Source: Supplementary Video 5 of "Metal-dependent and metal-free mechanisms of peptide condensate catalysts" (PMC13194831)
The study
The authors mix short, oppositely charged synthetic peptides that separate from buffer into dense droplets (condensates), vary the number of histidines and the zinc, and test how the droplets' physical properties relate to ester hydrolysis. There are no cells.

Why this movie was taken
It is part of the physical characterisation of droplets formed without zinc. The sample is R/E, 3 mM of each peptide; this pair carries tyrosine in place of histidine. It is in 10 mM Tris-HCl, pH 7.5, with 2.8% acetonitrile and no added ZnCl2, prepared directly in a Pluronic-coated glass well and imaged almost immediately. Single greyscale panel from a laser scanning confocal microscope (40x); no fluorescent marker is stated for this movie, and the image looks like transmitted light. The red arrows were added by the authors; their meaning is not stated. Scale bar 5 µm. The real frame interval is not given (exported at 31.6 frames per second), and no clock is printed.

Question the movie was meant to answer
How do the droplets behave over time, and what does this suggest about their material state?

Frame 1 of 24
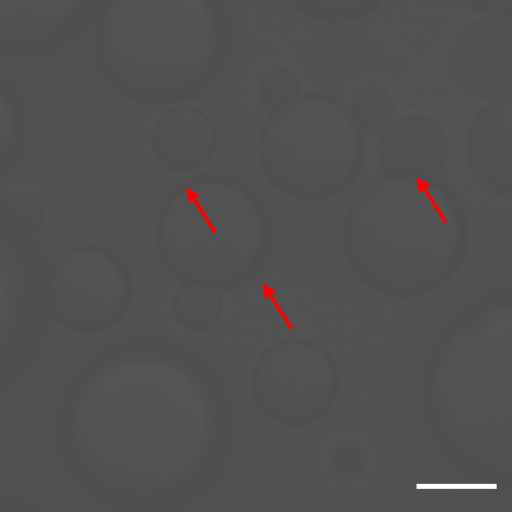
The peptides have already separated from the buffer into a dense phase. In R/E, arginine-rich and glutamate-rich chains presumably neutralise one another, releasing counterions, while arginine and tyrosine side chains probably add cation–π and stacking contacts; with no histidine and no added zinc, metal bridges should not contribute. Each droplet would be a peptide-rich pool in equilibrium with a dilute surrounding solution, and the contrast is probably its higher refractive index.

The droplets are round in outline, from about 2 µm to roughly 10 µm across, as expected when interfacial tension minimises surface area and the interior can yield. Roundness alone does not prove they are liquid now, since a droplet can set after rounding up. The stronger test is what happens on contact: a liquid pair should open a neck and relax into one larger sphere, at a speed set by viscosity against interfacial tension, whereas a gel would stall as a joined pair.

Several small droplets abut or overlap larger neighbours, yet each keeps its own outline, with no clear neck. They may be separated by a thin buffer film, or lie at different heights, as their differing focus suggests. The arrows point to contacts or gaps between neighbours, possibly where fusion is expected. The wide size range fits earlier coalescence, but uneven growth would also produce it.

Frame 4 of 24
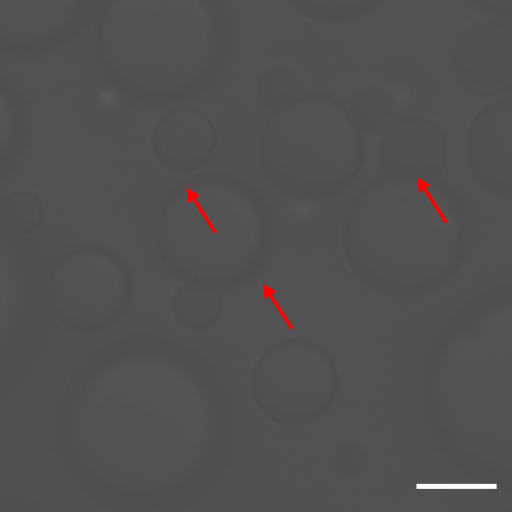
The droplets do not merge over this interval. Each pair at the arrows keeps two separate outlines, and the small droplets abutting larger neighbours show no widening neck. This does not yet argue for a gel. Liquid droplets can also sit side by side while a thin buffer film between them drains, and any residual surface charge from unequal arginine and glutamate would slow that step. Some pairs may also not truly touch, because they lie at different heights. Without a known frame interval, the wait cannot be turned into a viscosity.

The larger droplets hardly move, probably because they have settled near the coated glass. Faint, blurred bright spots appear in the buffer between them only in the latest frame. They are probably small droplets drifting through above the focal plane and acting as weak lenses, which would mean that material is still arriving from suspension, but one frame cannot establish that.

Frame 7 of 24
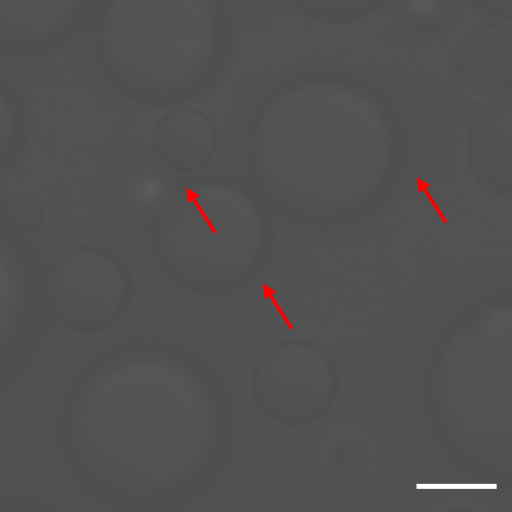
The droplets now fuse, and they behave as liquids. The central large one goes first: the small droplet abutting it and a blurred droplet that had drifted down beside it both vanish, and it widens from about 6.8 to 7.2 µm, which needs roughly both their volumes. In the next step the cluster at the right-hand arrow, two large droplets and four smaller neighbours, is replaced by one round droplet about 9.3 µm across. Treated as spheres, the lost droplets predict about 9.2 µm, which favours coalescence over loss from focus.

No neck is caught, so interfacial tension rounds the product within one frame interval, whereas apparent contact lasted several. Film drainage and rupture therefore probably set the wait. A bright spot over the smaller large parent, probably a suspended droplet, is gone too, and its arrival may have started the rupture. The merged droplet sits near that parent rather than at the combined centre, perhaps because it held the glass more firmly.

A blurred droplet sharpened beside this cluster just beforehand, supporting continued arrival from suspension. The left-hand arrow's pair remains separate.

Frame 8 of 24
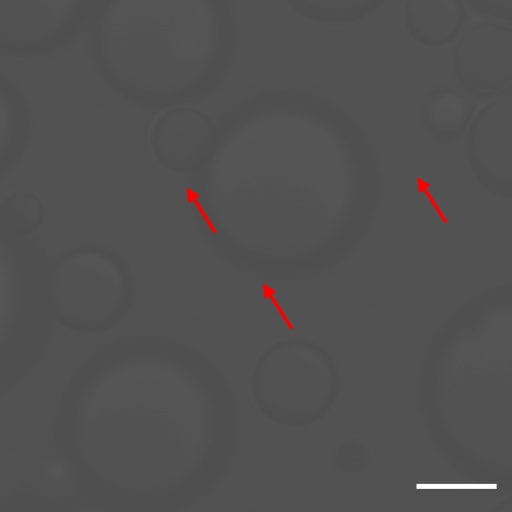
The two large central droplets coalesce, the strongest evidence so far that R/E forms a liquid. Their separate outlines, about 9.3 and 7.2 µm across, give way to one round droplet of 10.6 µm, almost exactly what adding two spherical volumes predicts, so the peptide phase appears to be conserved. Relaxation time grows with droplet size as well as with viscosity over interfacial tension, so complete rounding of such a large pair within one interval is a stricter test than the small fusion. It implies that peptide contacts break and re-form fast enough for the interior to flow, though without the interval no viscosity follows.

The product first appears between its parents, slightly nearer the smaller than their combined centre, so neither was strongly pinned to the glass. The small droplet at the left-hand arrow now overlaps its rim yet stays separate, perhaps behind a buffer film or at another height.

At the top edge a blurred spot has given way to a sharp droplet, and a second droplet, still blurred, appears beside a large one at the right-hand edge. Both fit continued settling.

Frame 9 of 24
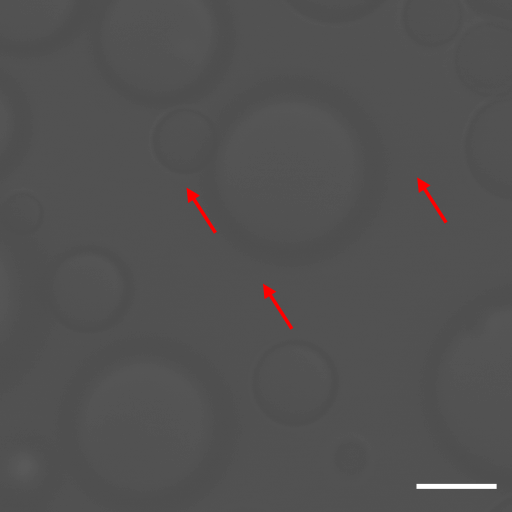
The merged central droplet is still mobile after rounding. It shifts about 1 µm up and to the right at unchanged diameter, so this is movement of a conserved peptide pool, not another fusion. Shape relaxed first and position continued to adjust, perhaps as flow from the merger died away or its footprint on the Pluronic-coated glass crept. Either reading implies weak anchoring. The small droplet at the left-hand arrow barely follows, which argues against a stiff bridge and fits a lubricating buffer film or a different height.

The small, still blurred droplet near the right-hand edge disappears. It had abutted a larger neighbour, whose rim now lies about 0.1 µm further out. Absorbing a droplet of that size, roughly 3 µm across, would widen the neighbour by about this much, so coalescence is more likely than loss from focus, although a tiny shift of the neighbour would look the same. A blurred spot near the lower left brightens, probably another suspended droplet drifting through.

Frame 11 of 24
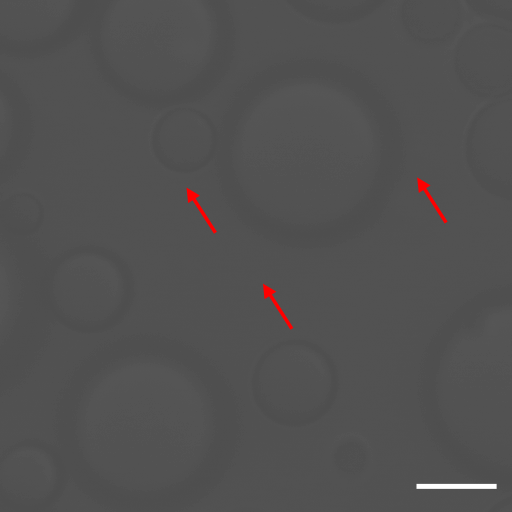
The merged central droplet keeps sliding as a whole, which shows that it is only weakly held by the Pluronic-coated glass. It travels roughly 1.4 µm up and to the right over two intervals, at unchanged diameter, while its neighbours stay put, so stage drift is excluded. My earlier idea of flow dying away after the merger now looks unlikely, because viscosity should stop such flow almost at once at this scale. Slow creep of the droplet's footprint is more probable, though gentle convection acting on an unpinned droplet could also do it.

As it moves, its rim draws clear of the small droplet at the left-hand arrow, with no strand or distortion. The two peptide phases were therefore probably never joined: overlap in projection is not contact.

The blurred spot at the lower left resolves into a round droplet about 4 µm across beside a large one, without fusing. This supports the earlier reading that suspended droplets are settling into focus, as a dense peptide phase would.

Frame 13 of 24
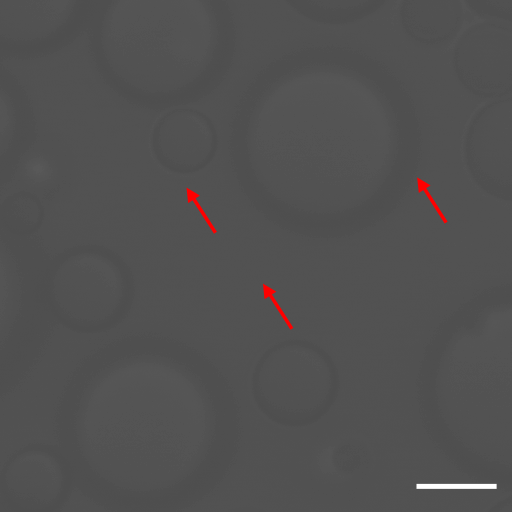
No new fusion occurs, but the merged central droplet is still gliding up and to the right, by about 1.2 µm over two intervals at roughly unchanged diameter. Its steps appear to shorten, from about 1 µm just after rounding to perhaps 0.5 µm now. A slowing slide fits a footprint creeping toward a new resting place on the Pluronic-coated glass better than steady convection, though the blurred rim makes the slowing tentative and variable flow could mimic it.

The retreating droplet opens a clear buffer gap beside the small droplet at the left-hand arrow, which stays round and in place. This strengthens the reading that the pair never shared peptide phase.

The recently settled droplet at the lower left shifts roughly 0.5 µm toward its large neighbour. Their rims now overlap in projection, yet no neck forms, so contact remains unproven. Blurred bright spots come and go within single frames, probably small suspended droplets still drifting overhead.

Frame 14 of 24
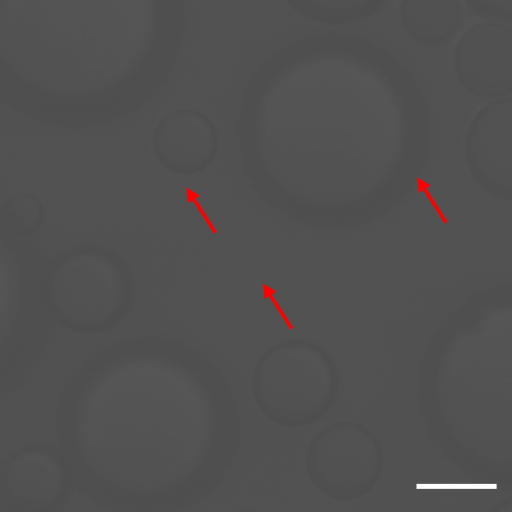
Another coalescence occurs, showing that the R/E peptide phase still flows. The large droplet above the left-hand arrow, the one cut off at the upper left corner, and probably a third at the left edge give way to one smoothly curved droplet, perhaps 12 µm across. No neck is caught, so interfacial tension again rounds a large body within one interval. The field edge truncates parents and product, so volume conservation cannot be checked here. The small droplet at the left-hand arrow takes no part: its large neighbour withdraws and it barely moves, although their rims had almost touched.

The central droplet slides almost another 1 µm up and to the right. The slowing seen before has not lasted, so gentle flow or uneven adhesion becomes as plausible as footprint creep.

Near the lower edge, a dark droplet about 2 µm across had rested in place since the start, and a bright spot had just appeared beside it. Both are now replaced by one round droplet about 4.5 µm across. A suspended droplet has probably settled there and absorbed the resident, rather than the resident growing from solution, since no nearby droplet visibly shrinks.

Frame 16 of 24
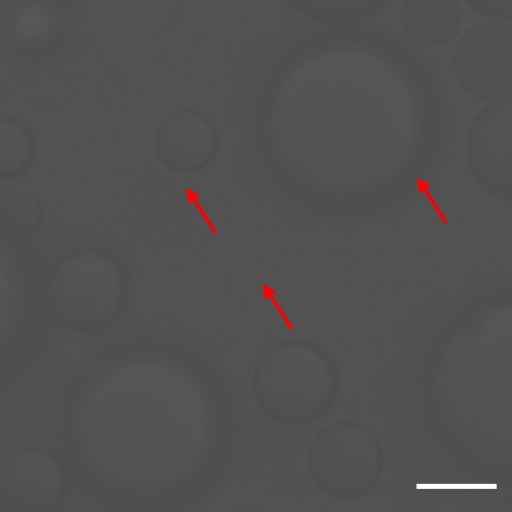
The large droplet that had just formed at the upper left leaves the field, so coalescence has put a big pool of peptide phase in motion without anchoring it. One interval later only its lower rim shows at the top edge, roughly 4–5 µm up and a similar distance right, and then it is gone. Fusion with an unseen droplet beyond the edge could pull it there, but sliding or flow would look the same.

The central droplet also moves about 1 µm up and right, nearing its neighbours without fusing. The large lower-left droplet and most small ones stay put. Both movers are recent merger products, which makes bulk flow less likely than I suggested and favours weak or uneven adhesion on newly covered Pluronic-coated glass.

A round droplet enters from the left edge, and a defocused one appears in the vacated corner, probably still suspended. Neither is evidence of growth from solution.

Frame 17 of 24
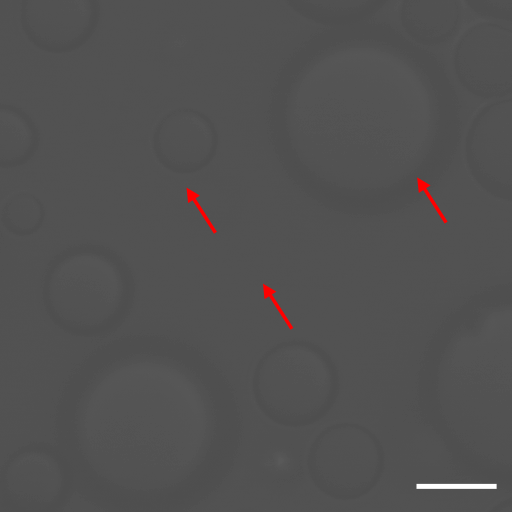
The large droplet at the left edge withdraws from view within one interval, leaving its round neighbour intact. Coalescence with that neighbour is ruled out, because the survivor stays about 5 µm across and would have had to swell greatly. Fusion with an unseen droplet beyond the edge probably pulled it away, as a liquid phase would allow, though sliding would look the same. Its retreat uncovers a 2.5 µm droplet that keeps its own outline, so their overlap was probably only projection.

The central droplet glides about 1 µm, now mostly rightward, and its blurred rim nearly meets the right-hand neighbour's without fusing. A droplet at the left edge shifts about 0.7 µm upward, so linking mobility to recent mergers looks less secure than I suggested; most small droplets still stay put, favouring uneven adhesion over uniform flow.

The defocused spot at the upper left gives way nearby to a sharp droplet about 4.5 µm across, consistent with further settling.

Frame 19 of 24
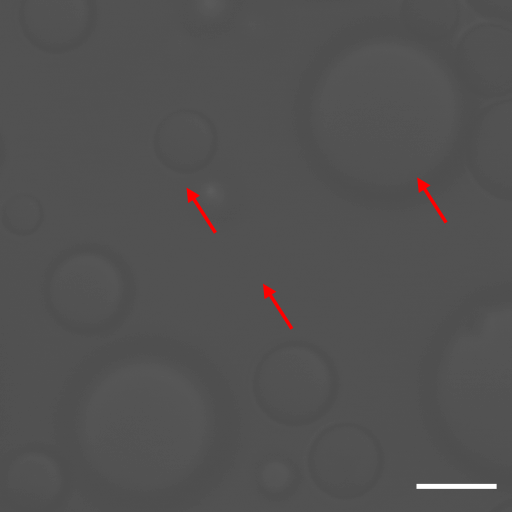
The central R/E droplet has slid up against its right-hand neighbours without fusing. It moves about 1.5 µm, mostly rightward, over two intervals at roughly unchanged diameter, and its blurred rim now overlaps theirs while their outlines persist. If these are near-spheres resting on glass, a large one can overhang a smaller neighbour without touching it, so the overlap need not mean resistance to coalescence; a buffer film could also still be draining.

The droplet at the left edge vanishes within one interval, and the one at the top edge withdraws over two. The central droplet does not swell enough to show that it absorbed the latter. Fusion with unseen droplets beyond the field is plausible for both, but sliding or flow remains possible.

The bright spot near the lower edge intensifies, then resolves into a round droplet about 2.5 µm across, a stepwise change that fits gradual settling. New blurred spots suggest the suspension is not exhausted.

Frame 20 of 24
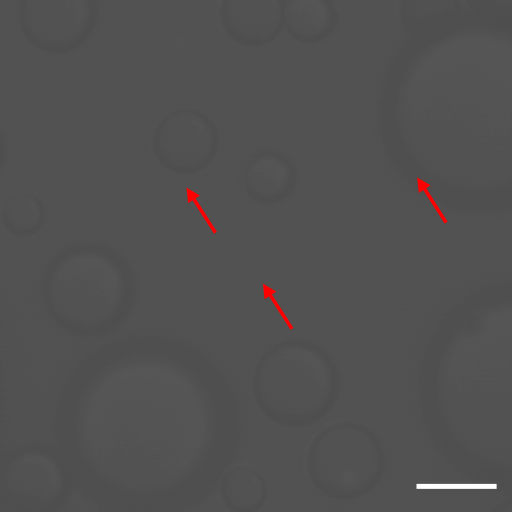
The central droplet now coalesces with its two right-hand neighbours, so their earlier overlap reflected a delay before contact or rupture, not resistance to fusing. Both neighbours' outlines vanish and one smooth droplet, about 12 µm across, takes their place. Adding their estimated volumes to the former 11 µm droplet predicts nearly that, although the field edge cuts the product off. No neck is caught, so interfacial tension still rounds even this large body within one interval.

The pool's centre jumps about 6 µm toward the smaller partners, far past their combined centre and faster than the earlier 1 µm glides. They were probably held more firmly by the glass, though fusion with an unseen droplet beyond the edge could add to the pull. The droplet above the product keeps its outline despite overlapping its rim.

Three small droplets sharpen in the cleared buffer, two of them near earlier blurred spots, consistent with continued settling. The small droplet near the lower edge is replaced by a sharper one about 2 µm to its left, probably the same one drifting as it settled.

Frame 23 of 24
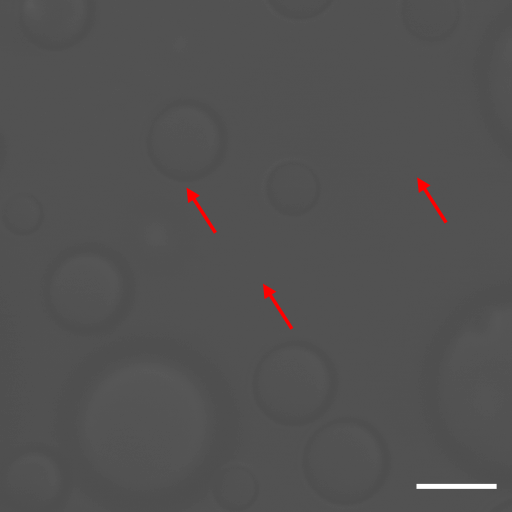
The droplets now grow by absorbing partners that settle onto them from above, so coalescence also runs vertically. A bright spot brightens over the droplet at the left-hand arrow and another over the droplet beside the scale bar; one interval later both spots are gone and the hosts are wider, from about 3.8 to 4.8 µm and from 4.6 to 5.2 µm. The spots are probably suspended droplets acting as lenses. Treated as spheres, the hosts each gained a droplet roughly 3.5–4 µm across. Abrupt growth under a vanishing spot favours fusion over peptide recruitment from solution. Two abutting droplets at the top edge also give way to one, probably by fusion, though the edge truncates it.

The large product at the right slides about 6 µm, mostly rightward, exposing a small droplet that stays put. This weakens my claim that its partners anchored it firmly. Whether flow, uneven adhesion or unseen fusions drive it is unclear. With no neck caught, R/E still appears liquid, without visible arrest.

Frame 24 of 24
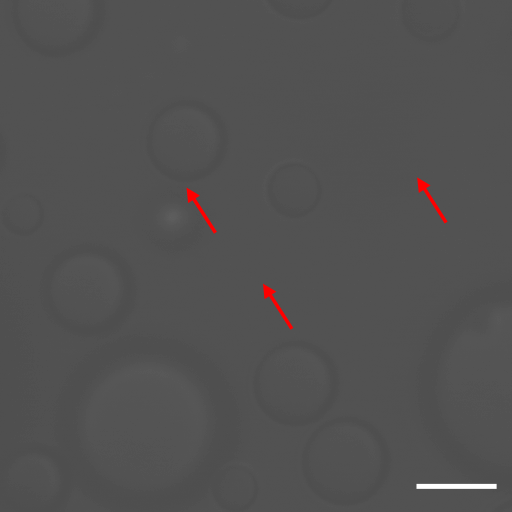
Coalescence continues to the last frame, again from above. The upper-left droplet widens from about 4.4 to 5.3 µm as the bright spot over it vanishes, as if it had absorbed a suspended droplet roughly 4 µm across, though the field edge truncates it. A third case of this pattern strengthens the vertical-fusion reading. A fainter spot over the large lower-right droplet also goes, but any widening there would be too small to tell. Below the left-hand arrow, a faint spot brightens and shifts about 1.5 µm, probably one droplet still drifting down.

The large droplet at the upper right edge withdraws, for reasons out of view. At the left edge a broad, blurred rim advances, so another large droplet is probably sliding in.

Every arrowed site has now hosted a fusion, which is probably what the arrows mark. Across the movie, rapid rounding without caught necks indicates that zinc-free R/E stays liquid and coarsens mainly by coalescence, with no sign of ageing. Fusion times alone could give only the ratio of viscosity to interfacial tension, and without frame times not even that.

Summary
R/E peptides have already separated into dense droplets by frame 1, presumably because arginine and glutamate charges neutralise one another, with tyrosine contacts probably helping. Interfacial tension keeps the droplets round. Neighbours overlap in projection but stay separate through frame 4. Between frames 4 and 7 the central droplet absorbs two small ones, and the cluster at the right-hand arrow becomes one droplet. At frame 8 two large droplets merge into one 10.6 µm across, conserving volume. This product glides about 8 µm up and right through frame 19, then joins two neighbours at frame 20. Other large droplets merge at the upper left at frame 14, and the product leaves the field by frame 16. Meanwhile, blurred spots resolve into droplets, consistent with settling from suspension. By frames 22 and 24 three droplets have widened as bright spots over them vanished, probably fusions from above. Coarsening is therefore mainly by coalescence. Real times are unknown.

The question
Zinc-free R/E droplets behave as liquids: they coalesce, round up and approximately conserve volume. Frames 7, 8 and 20 show this best; frame 14 supports it, although the field edge truncates that droplet, and frames 22–24 support it indirectly. No stalled pair or persistent neck appears, and fusion continues to the end, so nothing suggests gelation or ageing. By contrast, in the authors' Supplementary Video 3 (R2H/E2H with 0.67 mM zinc) joined droplets keep a bulge for more than ten frames. That shows slow relaxation is visible by this kind of imaging, but peptides, concentrations and possibly intervals differ, so zinc's effect cannot be read from the pair. The answer is clear for a liquid-like state on this timescale, but only partial for material properties. Every neck opens and relaxes between frames, so without the interval not even a bound on viscosity over interfacial tension follows. In other condensates internal stress relaxation also shapes fusion time (PMC8514506), so fusion alone would not settle the rheology. Slow elastic behaviour and later hardening are untested.

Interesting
First, fusion is delayed and then abrupt. Film drainage, residual charge or height differences could set the delay, making rupture the slow step. I am moderately sure; overlap is not proof of contact. Fast z-stacks, optical-tweezer pairing, and varied salt or R:E ratio would test it.

Second, the large merged droplet glides (frames 8–19) while many small ones stay put. Uneven adhesion to the Pluronic coating, flow or contact-line creep could explain this. The motion is clear, the cause uncertain. Tracer beads, a sealed chamber and different coatings would separate these.

Third, droplets that do not fuse hardly change size: the 2.5 µm droplet at the left edge and the 5 µm one below the central arrow are only 2–3% narrower in frame 24 than in frame 1, too little to separate from focus drift. Ripening, the transfer of peptide through solution from small to large droplets, therefore seems slow here. I am fairly sure for this unknown duration. Longer timed imaging of isolated droplets, with dilute-phase peptide measurements, would test it.

